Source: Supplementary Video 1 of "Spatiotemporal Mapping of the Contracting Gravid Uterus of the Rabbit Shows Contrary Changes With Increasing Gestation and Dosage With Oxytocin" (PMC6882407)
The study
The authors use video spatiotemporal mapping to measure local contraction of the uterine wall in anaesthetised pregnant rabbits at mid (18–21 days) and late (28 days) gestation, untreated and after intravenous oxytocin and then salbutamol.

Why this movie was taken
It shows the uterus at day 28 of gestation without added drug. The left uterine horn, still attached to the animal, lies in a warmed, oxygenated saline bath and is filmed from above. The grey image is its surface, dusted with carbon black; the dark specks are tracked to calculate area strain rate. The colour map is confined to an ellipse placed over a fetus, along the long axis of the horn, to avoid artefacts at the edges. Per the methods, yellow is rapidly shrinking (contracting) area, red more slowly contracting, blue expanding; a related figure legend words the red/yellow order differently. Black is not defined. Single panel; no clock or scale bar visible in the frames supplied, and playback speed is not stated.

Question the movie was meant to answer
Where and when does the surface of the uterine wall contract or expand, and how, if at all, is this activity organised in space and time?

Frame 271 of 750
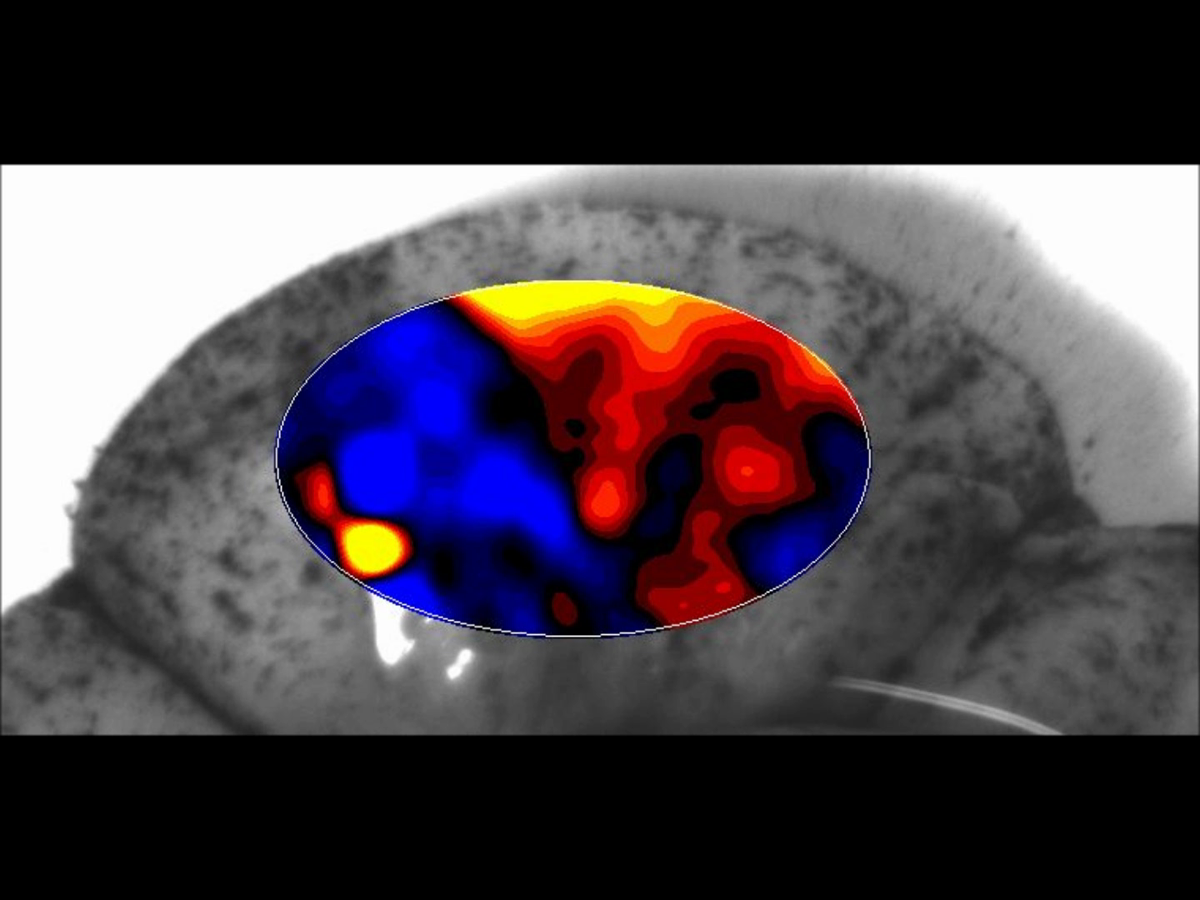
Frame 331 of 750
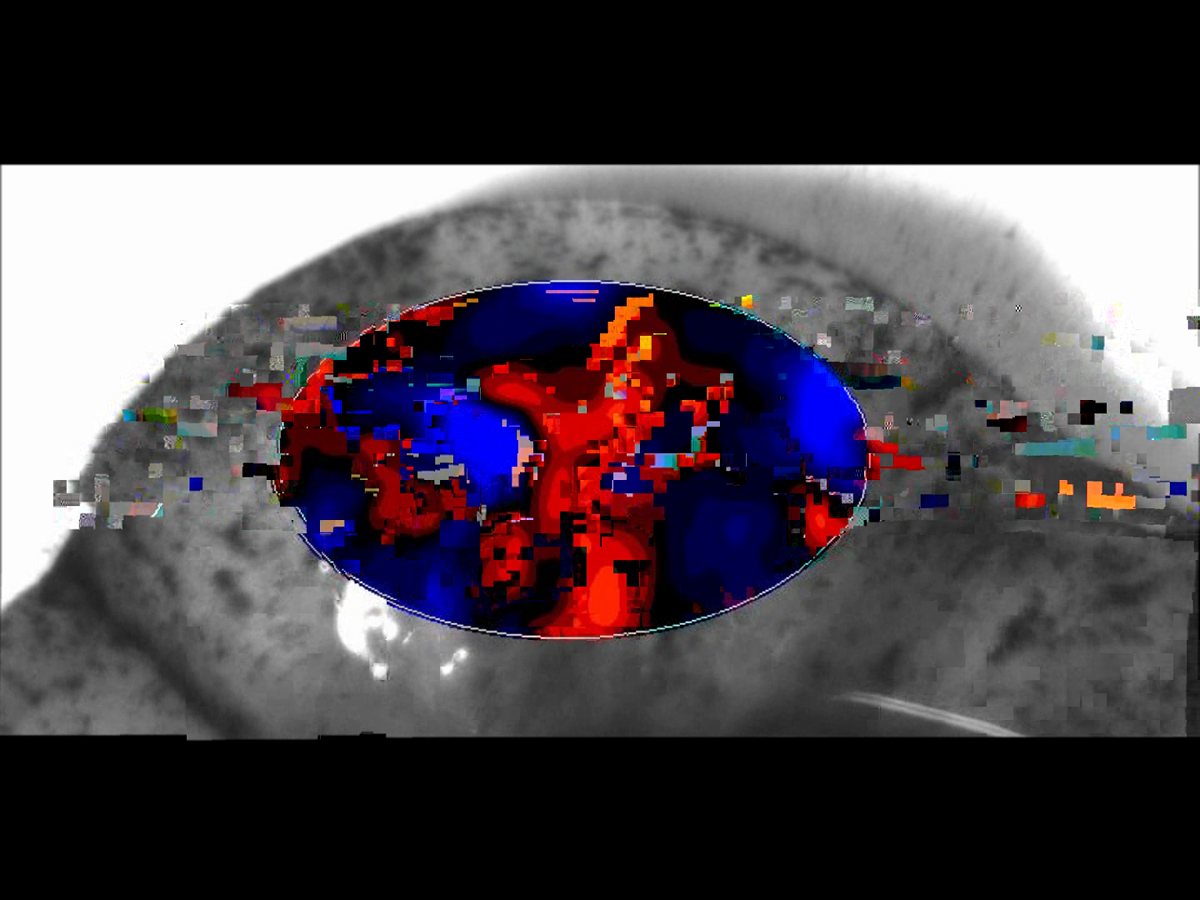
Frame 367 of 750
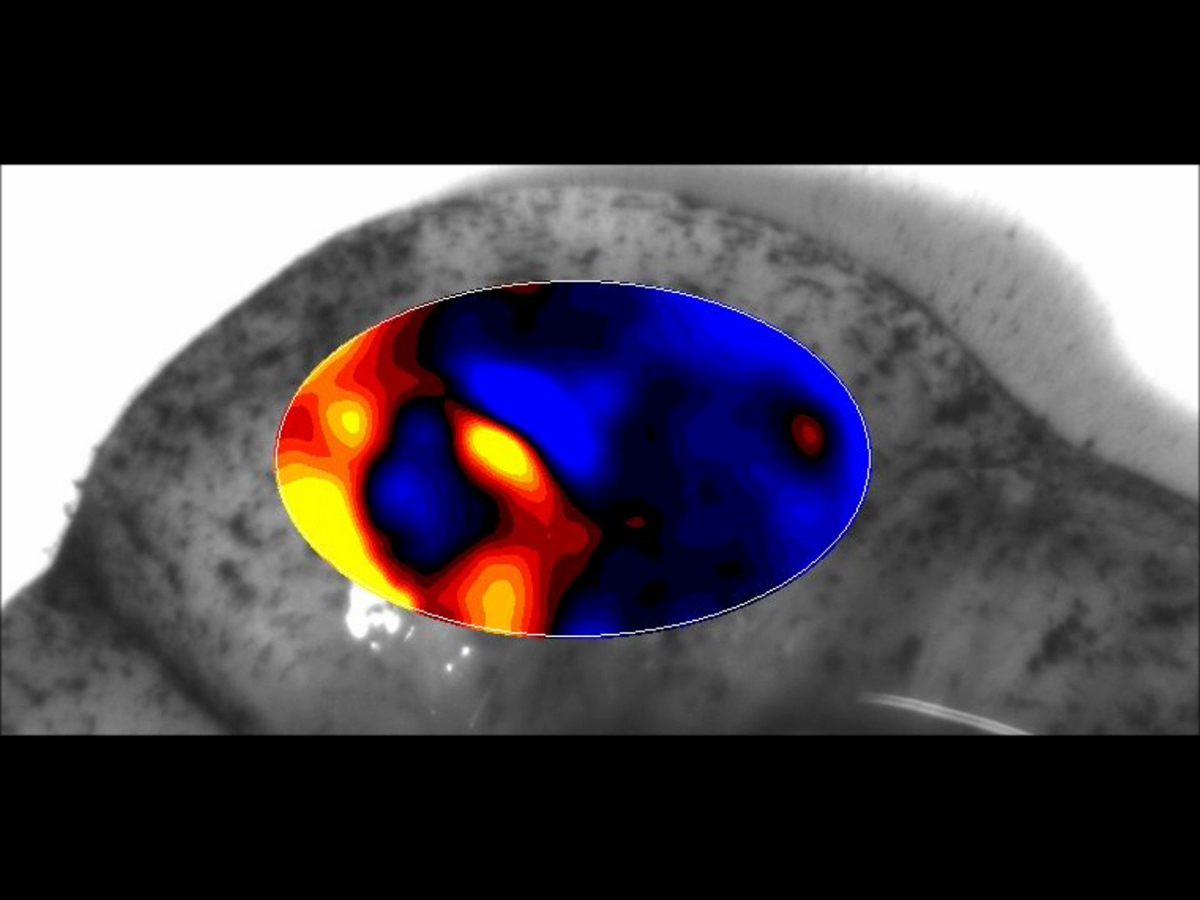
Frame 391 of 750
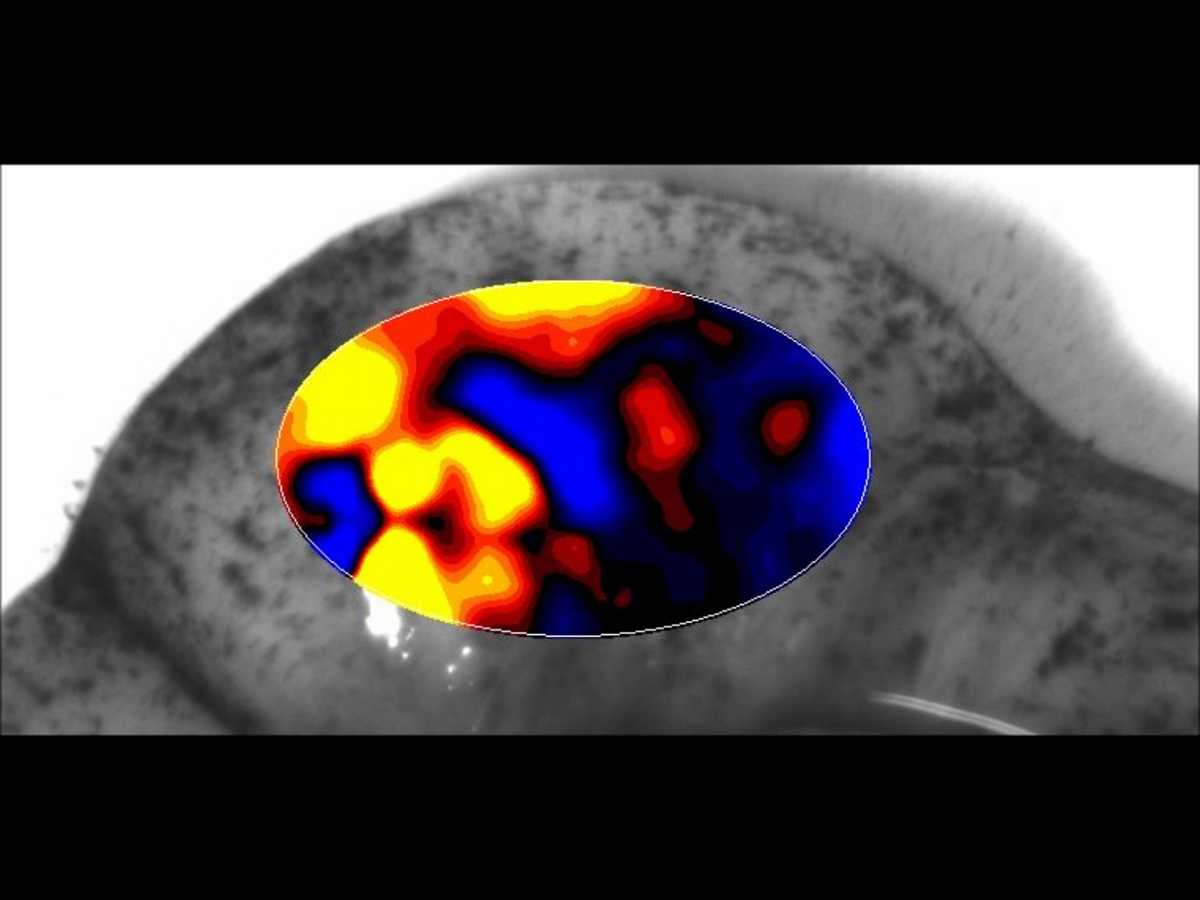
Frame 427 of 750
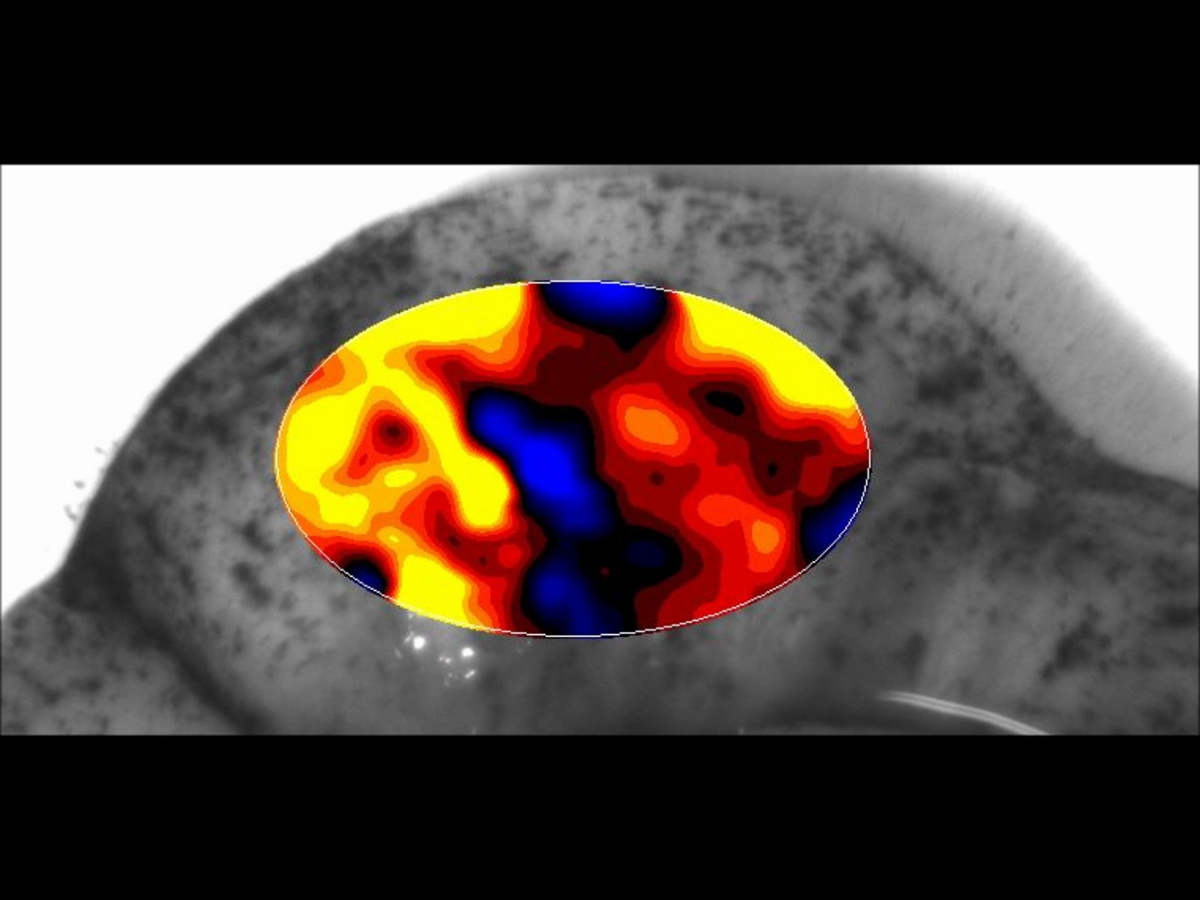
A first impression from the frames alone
One stretch of edge starts contracting four times: a preferred initiation site?. Frames: fast shortening appears at nearly the same axial position by 256-271, 383-404, 489-505 and 681-715. Between bouts this wall is quiet or expanding. At 489 a small spot arises inside expanding wall and by 505 is a fast patch. The notes treat these as separate long-edge bouts and conclude that there is no fixed pacemaker. Seen together, they suggest that one site fires repeatedly. Established knowledge: myometrial cells can fire spontaneously, and initiation sites in the uterus are usually described as changeable. Inference: this may be a locally excitable bundle, a point where excitation repeatedly enters from the hidden face, or a mechanically stretched crest. Starts are irregularly spaced, so no rhythm is claimed. The wall curves away here, so repeated rolling could mimic shortening.

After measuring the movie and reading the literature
Four edge contractions, but no proven trigger site
One stretch of a pregnant rabbit's womb wall shortened four times in about 25 seconds of one film, but only one of the four was clearly an isolated start, their closeness is not convincingly beyond chance, and two bouts in a second film began on other wall, so a fixed trigger point is not supported.

What would settle this could not be run: a side view, electrodes on this wall, and many more bouts. The evidence is four bouts in one animal.

The first reader saw one stretch of uterine wall, at the upper margin of the mapped ellipse, contract four times and asked whether it is a preferred starting site. The description holds: 4 of 4 bouts are in the map, with fast colour first at frames 253, 385, 493 and 715 and quiet or expanding wall between. Bout 3 is a small spot born in non-contracting wall. Specks on neighbouring uncovered wall give an independent record, r=0.64 for area and 0.75 along the axis but only 0.29 across. They shorten along the axis in 4 of 4 bouts, though in bout 3 that wall widened enough that its area did not shrink. The film probably lasts about 25 s.

The interpretation is not supported. First, the bouts differ in form: along/across changes of -22/-21, -12/+4, -8/+15 and -3/-22%; across values rest on one short pair each, and the strain field gives a smaller across component for bout 1. Simple rolling suits only bout 4. Second, 3 of 4 are not clean local starts: bout 1 follows neighbouring activity and sweeps rightward outside the ellipse, bout 2 is bridged to a limb already contracting, and bout 4 has two precursors. Third, after correcting for sliding, starts span 43-70 px, about 3-4.5 mm. Random starts match that in 4.5-23% of draws with seven or eight starts and 2-7% with six, before allowing for choosing the site afterwards. Time spent contracting there is ordinary. Fourth, in Video 2, apparently the same horn, 0 of 2 registered bouts start on this wall; they lie about 3.5-12 mm away, although oxytocin confounds this and one early bout was not registered.

The best reading is the paper's: shifting patches without a consistent origin. Fig 7A ends near frame 223, so these bouts are not plotted. A review and human recordings describe mobile origins; excised rat uterus shows recurrent placenta-linked sites, so a preference is not absurd.

Against my reading: bouts 1-3 lie within 23-37 px at the upper two thresholds, bout 3 is isolated, and bout 2's outer shortening is centred on the site. A short-lived preferred patch keeps about 8-10%. The cause is untested.

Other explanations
1. Locally excitable or preferred initiation patch (about 10%). For: bouts 1-3 near one another in tissue coordinates; bout 3 arises in quiet wall; bout 2's outer shortening centred there. Against: differing strain form; 3 of 4 bouts not clean local starts; clustering near chance; 0 of 2 in Video 2. 
2. Repeated rolling at the curved edge (about 8% for the set; likely important for bout 4). Rolling about the long axis should foreshorten mainly across the edge. 1 of 4 bouts fits (bout 4), although circular-muscle shortening would look the same. Bouts 2 and 3 shorten along the axis while widening across it, and bout 1 shortens along by 21.6%, so this form of rolling alone is disfavoured in 3 of 4. Tilt of the long axis or bulging was not tested. 
3. Repeated entry from the hidden face at one point (about 9%). The exposed band contracts and sweeps rightward in 2 of 4 bouts (1 and 4), but from x about 430-440 rather than the proposed mid-edge point. The hidden face is not filmed. 
4. Decoding or display artefact (about 3%). Block corruption affects about frames 313-355, between bouts 1 and 2, but along-axis shortening is seen independently in the grey specks in 4 of 4 bouts.

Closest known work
PMC6882407 (source, opened) is nearest: same recording, states random patches and no consistent origin, but in the text read does not test start positions in tissue coordinates. 
PMC13134432 (opened at passages, review): mobile initiation sites and no fixed pacemaker in the human; multiple initiation sites in several species; cites Lammers 2015 with rat initiations dominated by the ovarian end, not so in guinea pig. 
PMC6046083 (opened at passages, excised rat uterus, electrode arrays): initiation near placental sites on the mesometrial border in eight of nine recordings, so preferred sites can exist; differs in species, method and link to placenta, whose position here is unknown. 
PMC7376519 (opened at passages, ex vivo non-pregnant human uterus): no preferred pacemaker region, origin varied over events. 
PMC10973447 and PMC12949145 (rat multichannel mapping): search results only, not opened. 
LEFT AS NEW: only the tissue-registered comparison of four bouts in one film, which does not establish a site.

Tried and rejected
Whole-margin kymographs and time-contracting maps to look for a hot spot at top centre: none; the strongest in Video 1 is a lower-centre strip near the glare, possibly a tracking artefact. Automated onset detection with random-start tests: mostly near chance, a few settings at 2-5%. Grey strain outside the rest of the ellipse: poor or inverted agreement with the map in several sectors, so only the top arc was used. Template registration of Video 2 to Video 1 at frames 337-355 jumped to false matches, so sequential tracking from frame 325 replaced it. Ventilation as driver: a few tracked points show slow drifts of tens of pixels with no obvious repeat at the bout intervals, but coarsely sampled; not excluded.

